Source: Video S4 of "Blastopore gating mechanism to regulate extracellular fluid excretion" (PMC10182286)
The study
The authors work on Xenopus laevis embryos at the neurula stages. They measure fluid pressure in the archenteron, a fluid-filled cavity whose posterior opening is a slit called the blastopore, and ask how this fluid is held in or released.

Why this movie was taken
It shows the method for testing how much pressure the closed blastopore can withstand. A living embryo without its vitelline membrane lies on its side in an agarose hollow filled with Arc-buffer. A pressure-measuring glass microelectrode is put into the archenteron, then a second needle continuously injects Arc-buffer containing phenol red (red dye marking the injected fluid; 5 nL/s is the standard rate). No genetic change or drug treatment is described. Single colour view through a stereomicroscope, after an opening title card. The clock is in seconds, with 0 at the injection into the archenteron. The embryo's exact stage (probably 18) and the scale are not stated for this movie.

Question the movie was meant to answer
As fluid is added to the archenteron, where is the red dye seen over time, and does the embryo change?

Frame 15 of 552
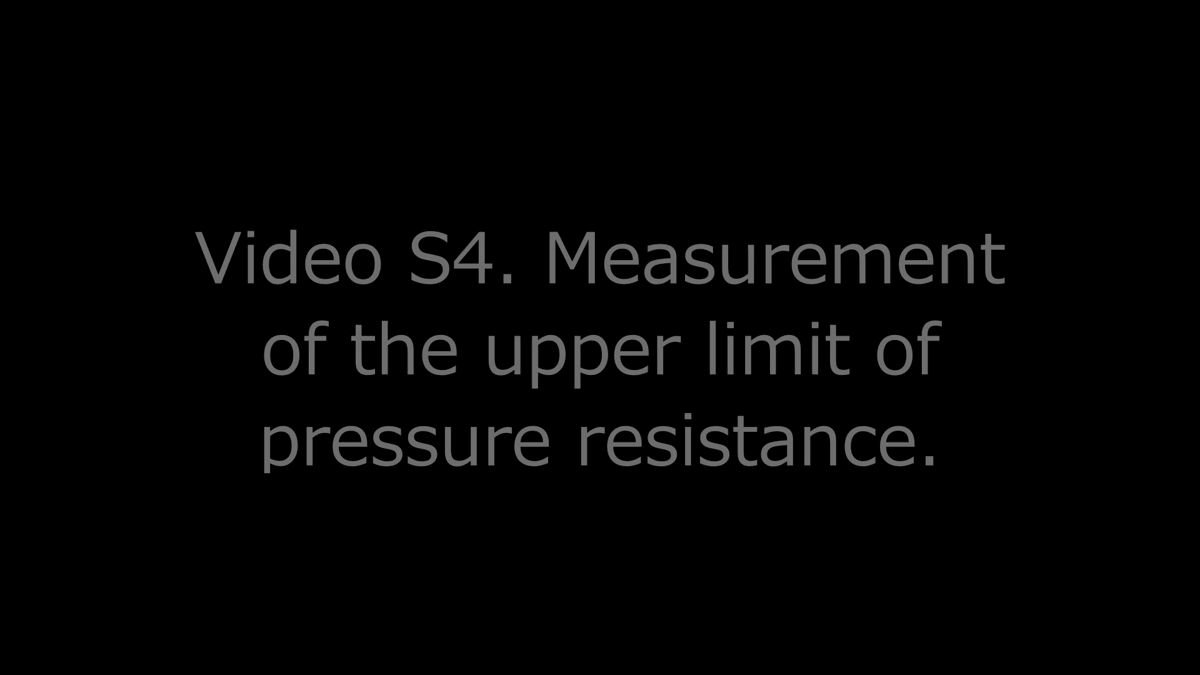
The neurula embryo of Xenopus is a closed, fluid-filled body. An inner endodermal lining surrounds the archenteron, mesoderm lies around that, and an outer epithelium sealed by tight junctions faces the medium. From other work in amphibians, epithelial cells are known to move ions inward and water follows by osmosis, so a fluid cavity can build up hydrostatic pressure that stretches the surrounding tissue. The archenteron has one natural weak point, the blastopore, where the lining meets the outer epithelium at the posterior end. By neurula stages its lips have come together into a slit, and contact between them, perhaps helped by actomyosin tension in the surrounding tissue, would have to hold the fluid in.

The experiment loads this seal by adding fluid faster than the embryo probably would itself, while the electrode reads the pressure. If the seal holds, the cavity should take up volume and the wall should stretch. If it gives way, phenol red should appear outside at the blastopore, whereas dye at a needle puncture or a tear would mean a different failure.

The embryo's state cannot be judged yet: only the title card is showing, naming the test as the upper limit of pressure resistance.

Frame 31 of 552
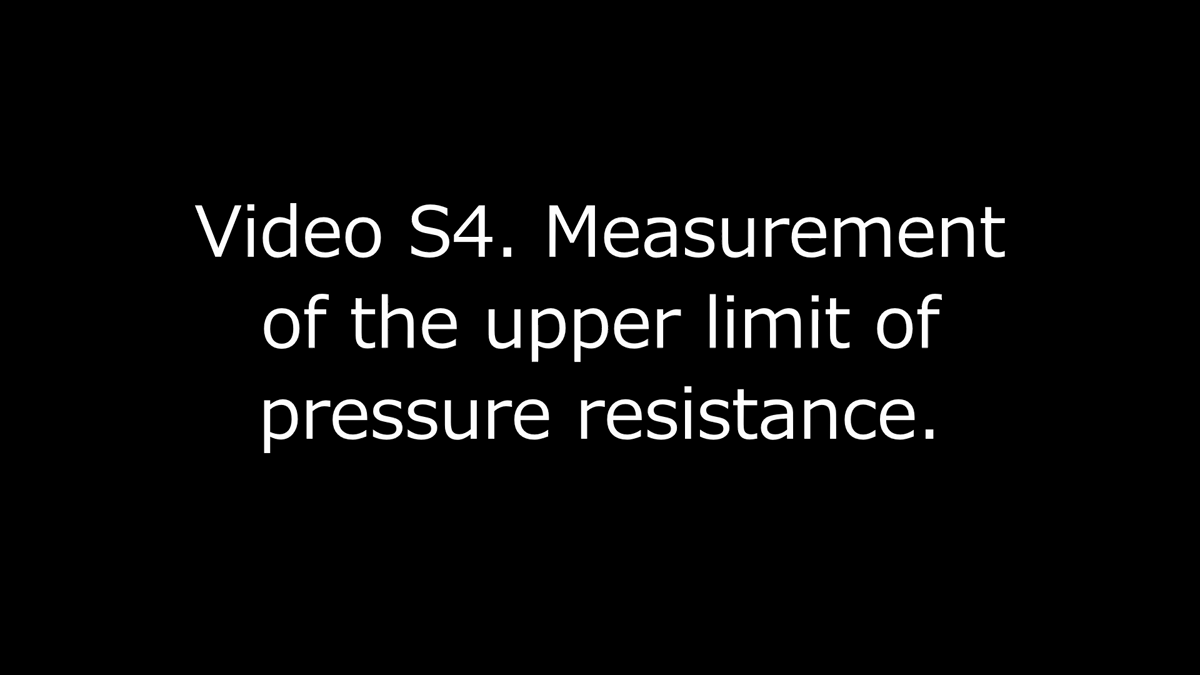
The embryo has not yet come into view, since the title card is still running, so nothing can be said about its archenteron, its wall or its blastopore, and no dye has been followed anywhere.

The test named on the card does sharpen what to look for. An upper limit of resistance implies a threshold: a lip-to-lip seal should hold while the pressure pushing it open stays below the forces closing it, and then leak once that balance tips. A leaky seal would instead let phenol red seep out from the start of injection. The delay between time 0 and the first dye outside, together with any swelling of the embryo before it, should therefore help separate these two behaviours, although a stretchy wall would lengthen the delay by taking up volume at little cost in pressure.

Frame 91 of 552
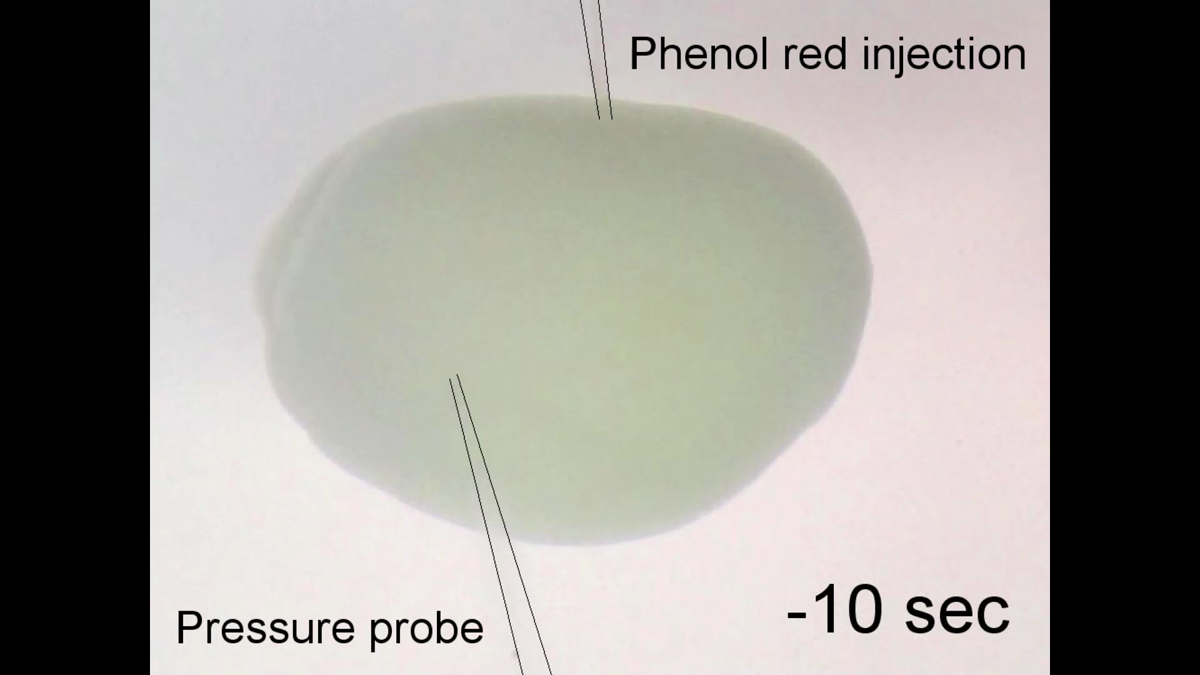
The embryo is at its baseline, holding its own fluid 10 seconds before the archenteron injection. It is elongated along the head-to-tail axis with a smooth, rounded outline. The ridges at one end look like the anterior neural folds, so the opposite, blunter end is probably posterior and should carry the blastopore, though no slit can be made out in this side view. Opaque, yolk-filled cells hide the archenteron itself.

The outlined pressure probe reaches into the anterior half, where the archenteron is typically broad in neurulae, while the injection needle is drawn at what is probably the dorsal margin. The body shows no obvious collapse around the probe, which suggests that the tissue closes tightly enough around the glass to prevent gross leakage, but a slow leak of the embryo's clear fluid would be invisible. No phenol red plume is visible outside, so later dye near the posterior end can be judged against this clean start.

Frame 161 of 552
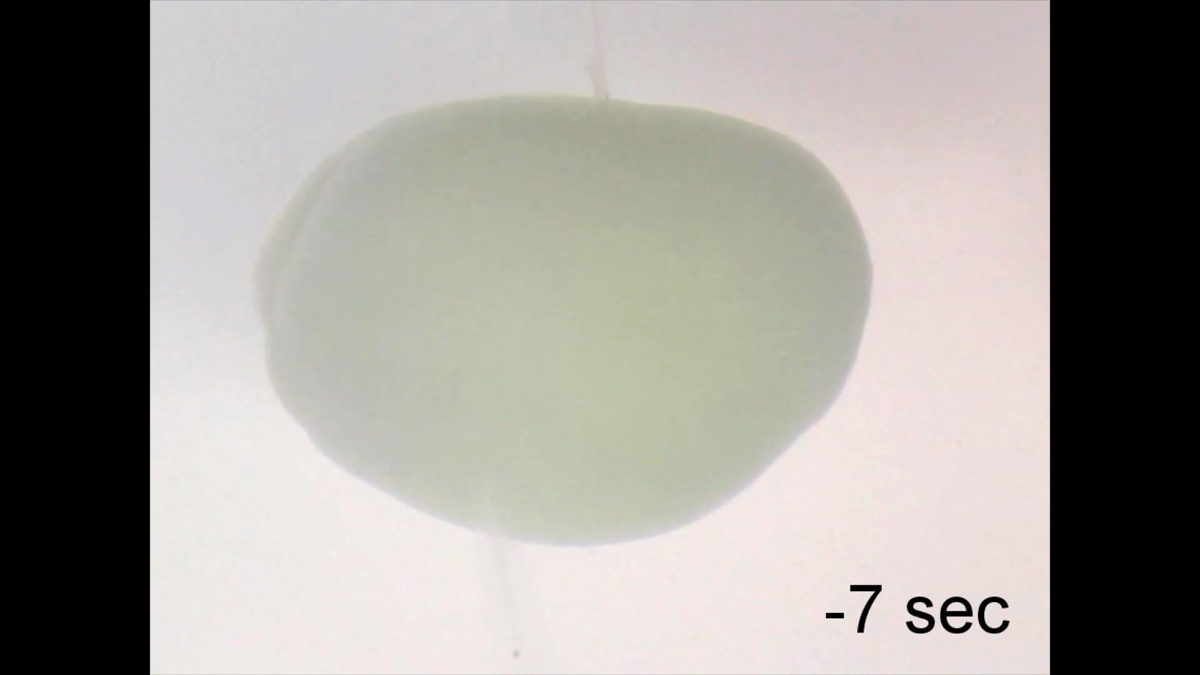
The embryo is still holding its resting shape 7 seconds before the archenteron injection. Its outline, the anterior folds and the posterior end match those 3 seconds earlier, so the wall has neither swollen nor sagged. That fits a cavity whose volume is steady with the pressure probe in place, although a small pressure change could pass without visible deformation.

With the drawn outlines gone, faint phenol red marks the injection needle where it meets the probable dorsal surface, and a small, faintly tinted tag sits against the glass just outside the embryo. The tag keeps its shape and place, whereas free dye would be expected to drift or fade, so it may be tissue or surface material caught on the needle more than escaped dye. Because the clock is still negative, it cannot in either case be injected fluid coming back out of the archenteron, and it should not be counted as leakage. No dye is visible in the medium at the posterior end, so the blastopore seal has yet to be challenged.

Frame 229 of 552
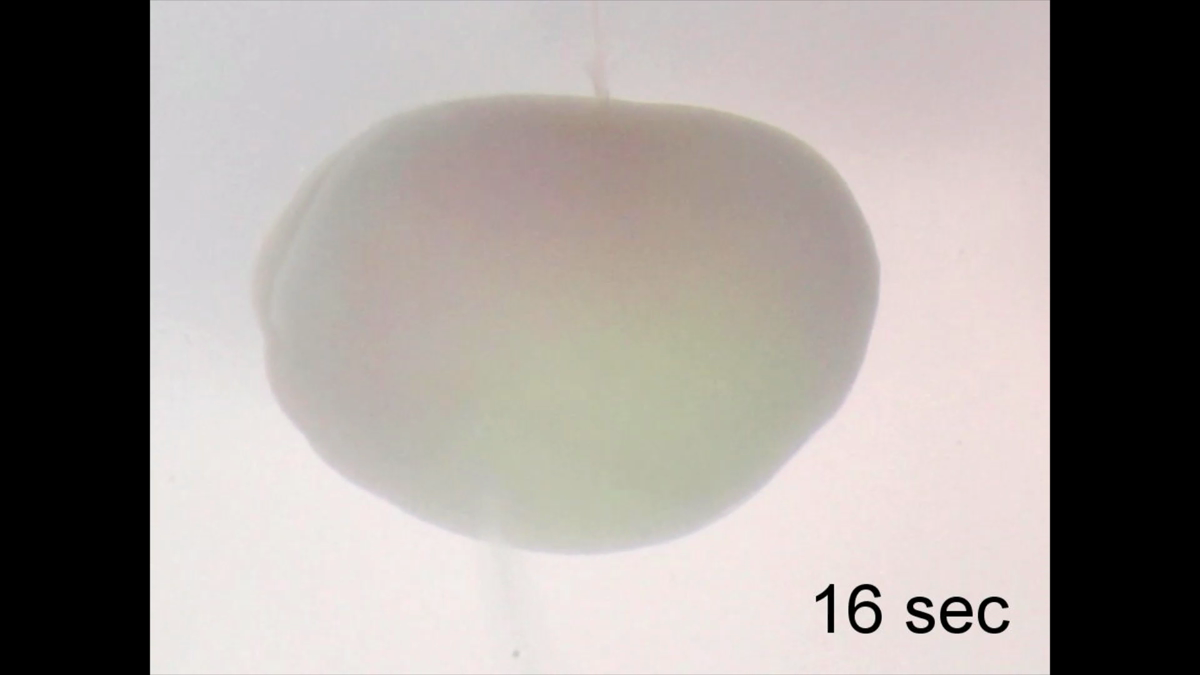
The archenteron is taking in the injected fluid and holding it, with the wall giving way slightly to make room. Phenol red first shows faintly beneath the dorsal surface at about 5 seconds, across much of the back almost as soon as under the needle. By 16 seconds it fills the dorsal half, dipping toward the belly anteriorly and reaching toward the posterior end. The posterior-ventral region stays pale, as expected if the cavity lies dorsally over a thick mass of yolky endoderm. That broad, confined pattern suggests bulk flow through one connected cavity, although the opaque tissue blurs its borders and hides the earliest dye.

The embryo has lengthened and deepened by roughly 1–2%, mostly since 8 seconds, with the posterior and ventral margins moving outward. Such swelling fits retained volume stretching the body wall, presumably with rising pressure. No dye emerges posteriorly, so the blastopore shows no visible leak so far. The tag on the needle has not clearly grown, arguing against major backflow at the puncture.

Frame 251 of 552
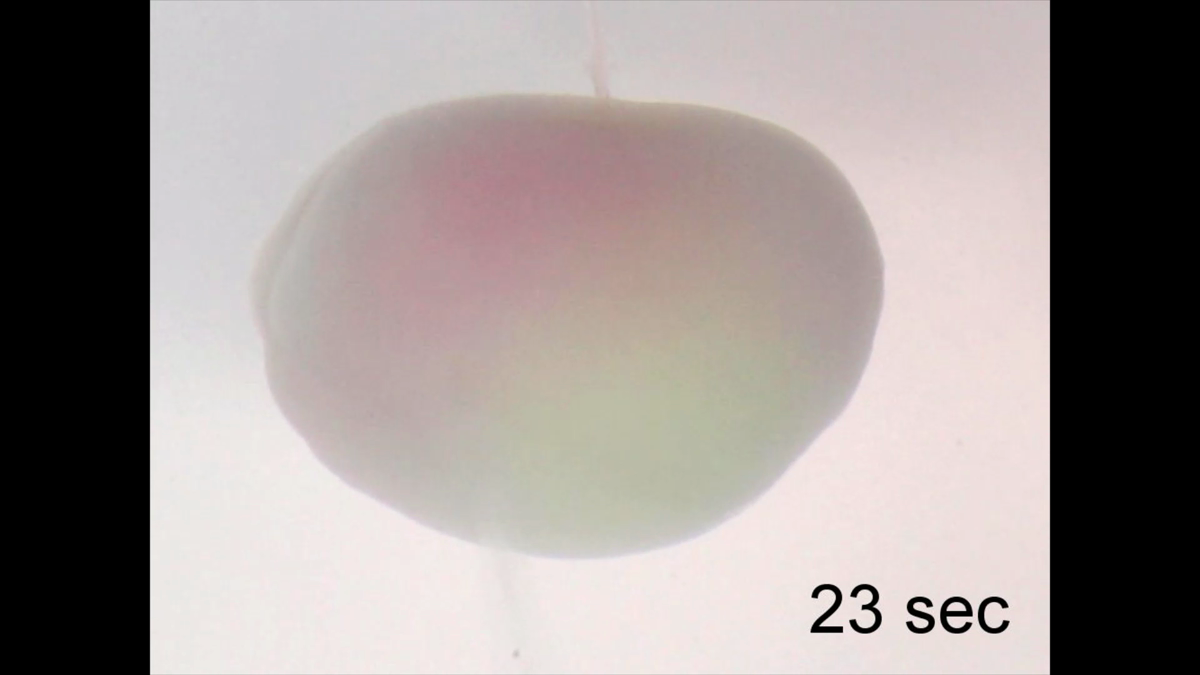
The archenteron is still storing the injected fluid rather than releasing it. Phenol red deepens steadily from 16 to 23 seconds, most strongly in the anterior-dorsal region, and its tint spreads down the anterior side toward the belly. That pattern fits the broad foregut end of the neurula archenteron, which curves around the front of the yolky endoderm; a deeper, more concentrated pool absorbs more light. A weaker tint strengthens in the posterior-dorsal region, so some dye has probably reached the narrower hindgut side of the blastopore, though overlying tissue makes its depth uncertain.

The posterior and ventral margins shift outward a little further, adding roughly 0.6% to length and a little over 1% to depth, without a sudden jump or collapse. The wall is therefore probably stretching gradually as volume accumulates, and pressure is presumably climbing. No dye appears outside the posterior end, and the tag on the needle shows no clear growth, so the blastopore shows no visible leak under this increasing load.

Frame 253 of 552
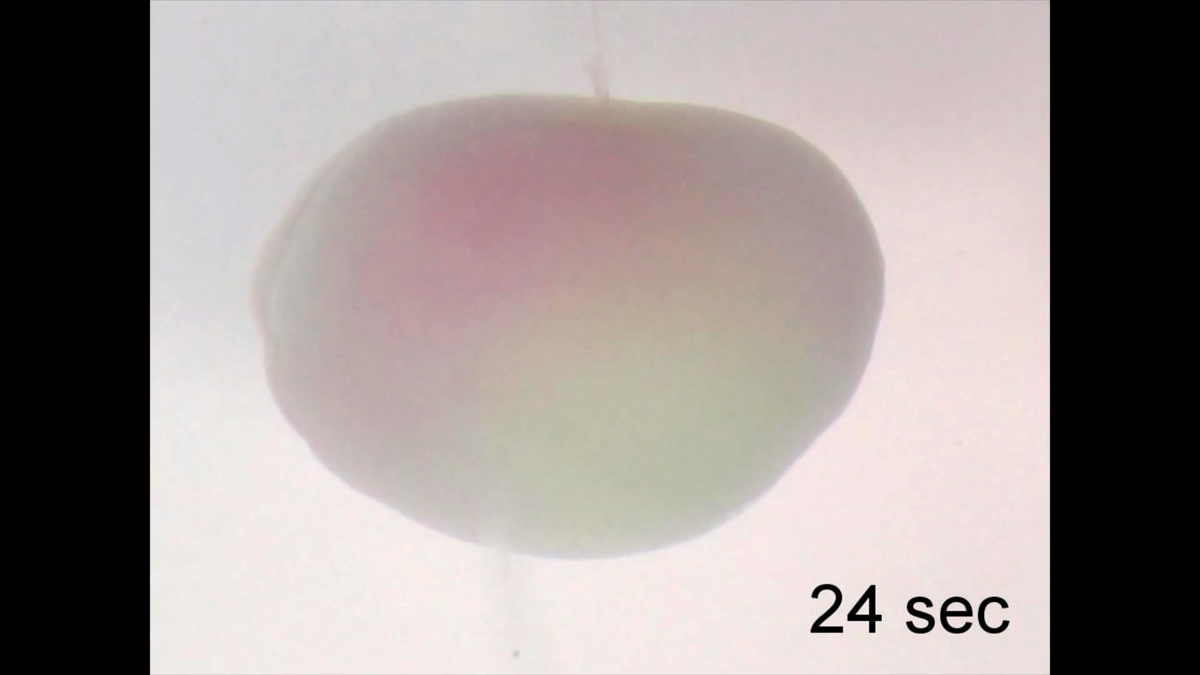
The archenteron is still holding its load, and the embryo does not visibly change in this one second. The anterior-dorsal pool of phenol red, the weaker posterior tint and the body outline all match the previous moment. The medium beside the posterior end differs only in a faint, diffuse tint with no stream or source, which is within image flicker and is not evidence of a leak.

A still outline does not mean that filling has stopped. At the standard rate, one second adds about 5 nL, roughly half a percent of an embryo of about 1 µL (a typical size, not measured here). That would lengthen each axis by less than 0.2%, too little to see. The blastopore lips therefore show no visible opening, and the wall shows no sudden recoil of the kind a large release of pressure might cause. A small leak, or one hidden from this side, remains possible.

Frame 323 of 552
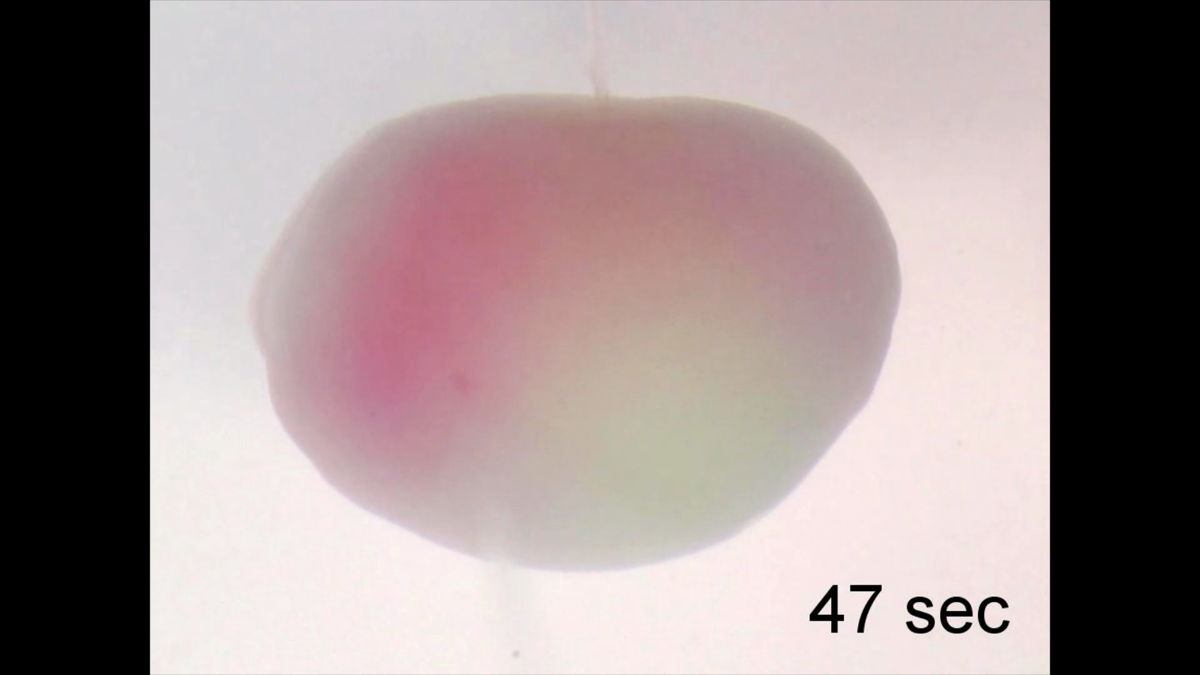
The archenteron keeps filling and the body wall keeps yielding, with no sign yet that the blastopore has opened. Phenol red deepens and its strongest pool extends ventrally along the anterior side, wrapping around the pale yolky endoderm, which supports the foregut reading given earlier. Because the embryo lies on its side, this ventral spread is not simply dye sinking; flow into the expanding foregut is more likely. The posterior-dorsal tint strengthens steadily, and from about 39 seconds a faint tint reaches close to the posterior tip, so injected fluid is probably loading the hindgut behind the blastopore.

The embryo gains roughly 2.5–3% in both length and depth, gradually, as its posterior, posterior-dorsal and ventral margins move outward. If the third axis stretched similarly, volume rose about 8%, roughly compatible with the standard rate adding about 115 nL to an assumed 1 µL embryo. Most of the fluid is therefore probably retained. No dye stream leaves posteriorly, and the tag on the needle has not grown. A small dark spot appears anteroventrally, close to where the probe tip was drawn, and may be dye around the probe.

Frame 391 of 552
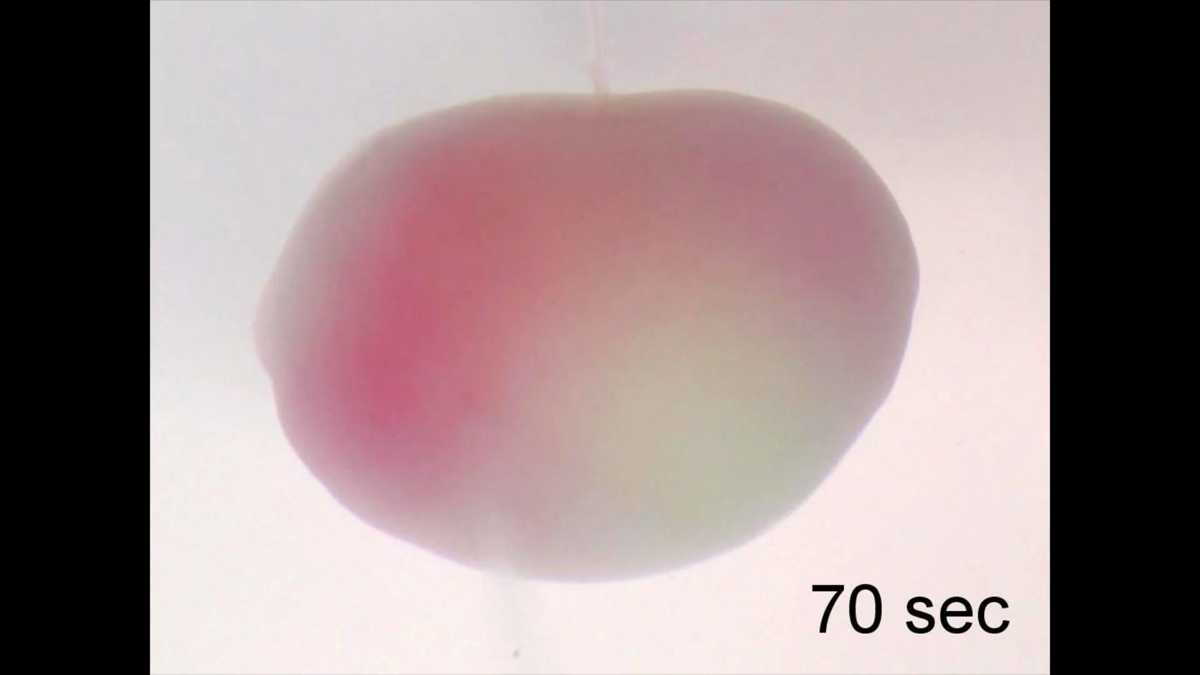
The archenteron is still storing fluid, and the body wall stretches at about the same pace as before. The embryo gains roughly 2.5% in length and 3% in depth over 23 seconds, much like the preceding 24. If the unseen axis follows, this steady expansion suggests that no large leak has begun, since a blastopore yielding substantially should slow the swelling. Pressure is probably rising, but the movie does not show the electrode reading.

Phenol red deepens in the anteroventral foregut while the anterior-dorsal pool changes little, and it strengthens steadily in the posterior-dorsal region and toward the posterior tip. The hindgut is therefore probably filling and bringing the load closer to the blastopore lips. The stretch is uneven: the posterior end and the back behind the needle move outward, whereas the anterior end and the needle site hardly shift, leaving a shallow saddle at the needle. The glass or stiffer axial tissue may restrain the back there.

No dye escapes posteriorly, and the tag on the needle has not clearly grown. The anteroventral spot persists faintly without growing, so it is not evidence of dye steadily accumulating around the probe.

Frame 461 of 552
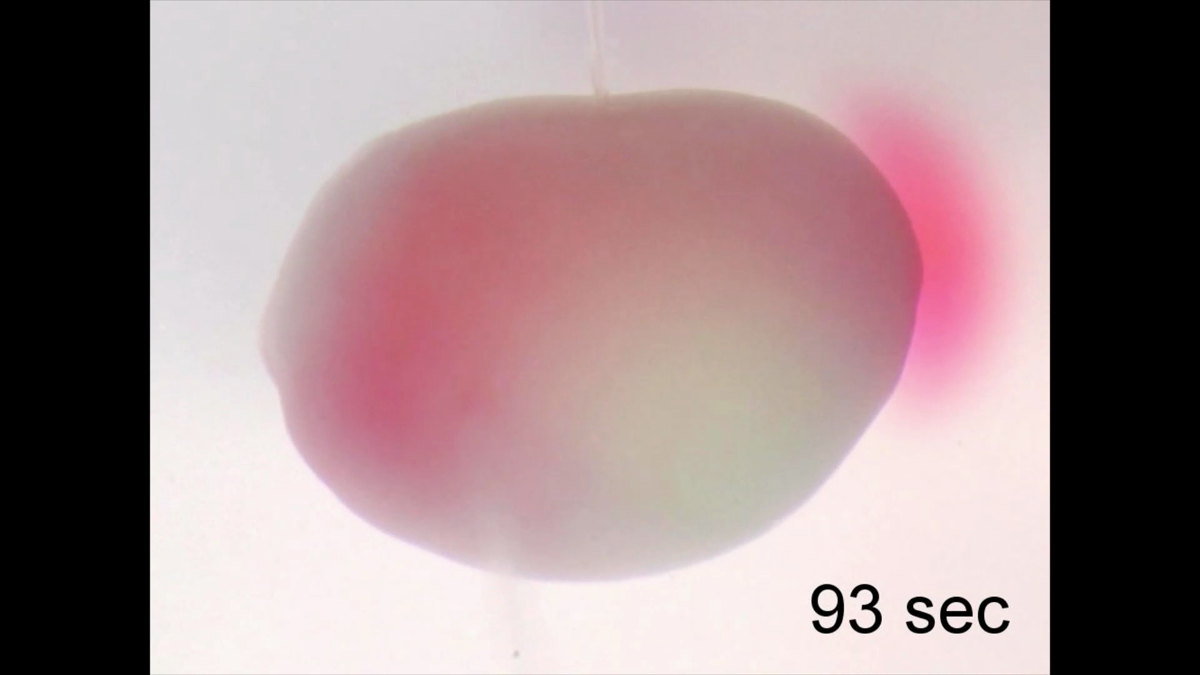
The closed blastopore has now given way, and the archenteron is venting through it. Phenol red first appears outside the posterior tip at about 75 seconds and grows into a broad, dense plume by 93 seconds. An exit in the expected blastopore position, after more than a minute of swelling, favours a seal with a threshold over one that leaked from the start. The true opening may be slightly earlier, because undyed archenteron fluid could leave first. The needle puncture shows no comparable outflow; a weak tint appears in the medium over the back from about 78 seconds, but it is no denser toward the puncture, so its source is unclear.

The embryo keeps swelling for about 5 seconds after the first dye, peaks at roughly 80–82 seconds, and has lost about 1% of its length and depth by 93 seconds. If injection continues, outflow therefore probably first falls short of it, then matches it, and finally exceeds it, as if the opening widens once breached. The body does not collapse and stays distended, so some pressure probably remains. Tint deepens just inside the posterior tip, consistent with fluid flowing through the hindgut, while the foregut pool stays nearly constant. Whether the lips separated reversibly or tore cannot be seen.

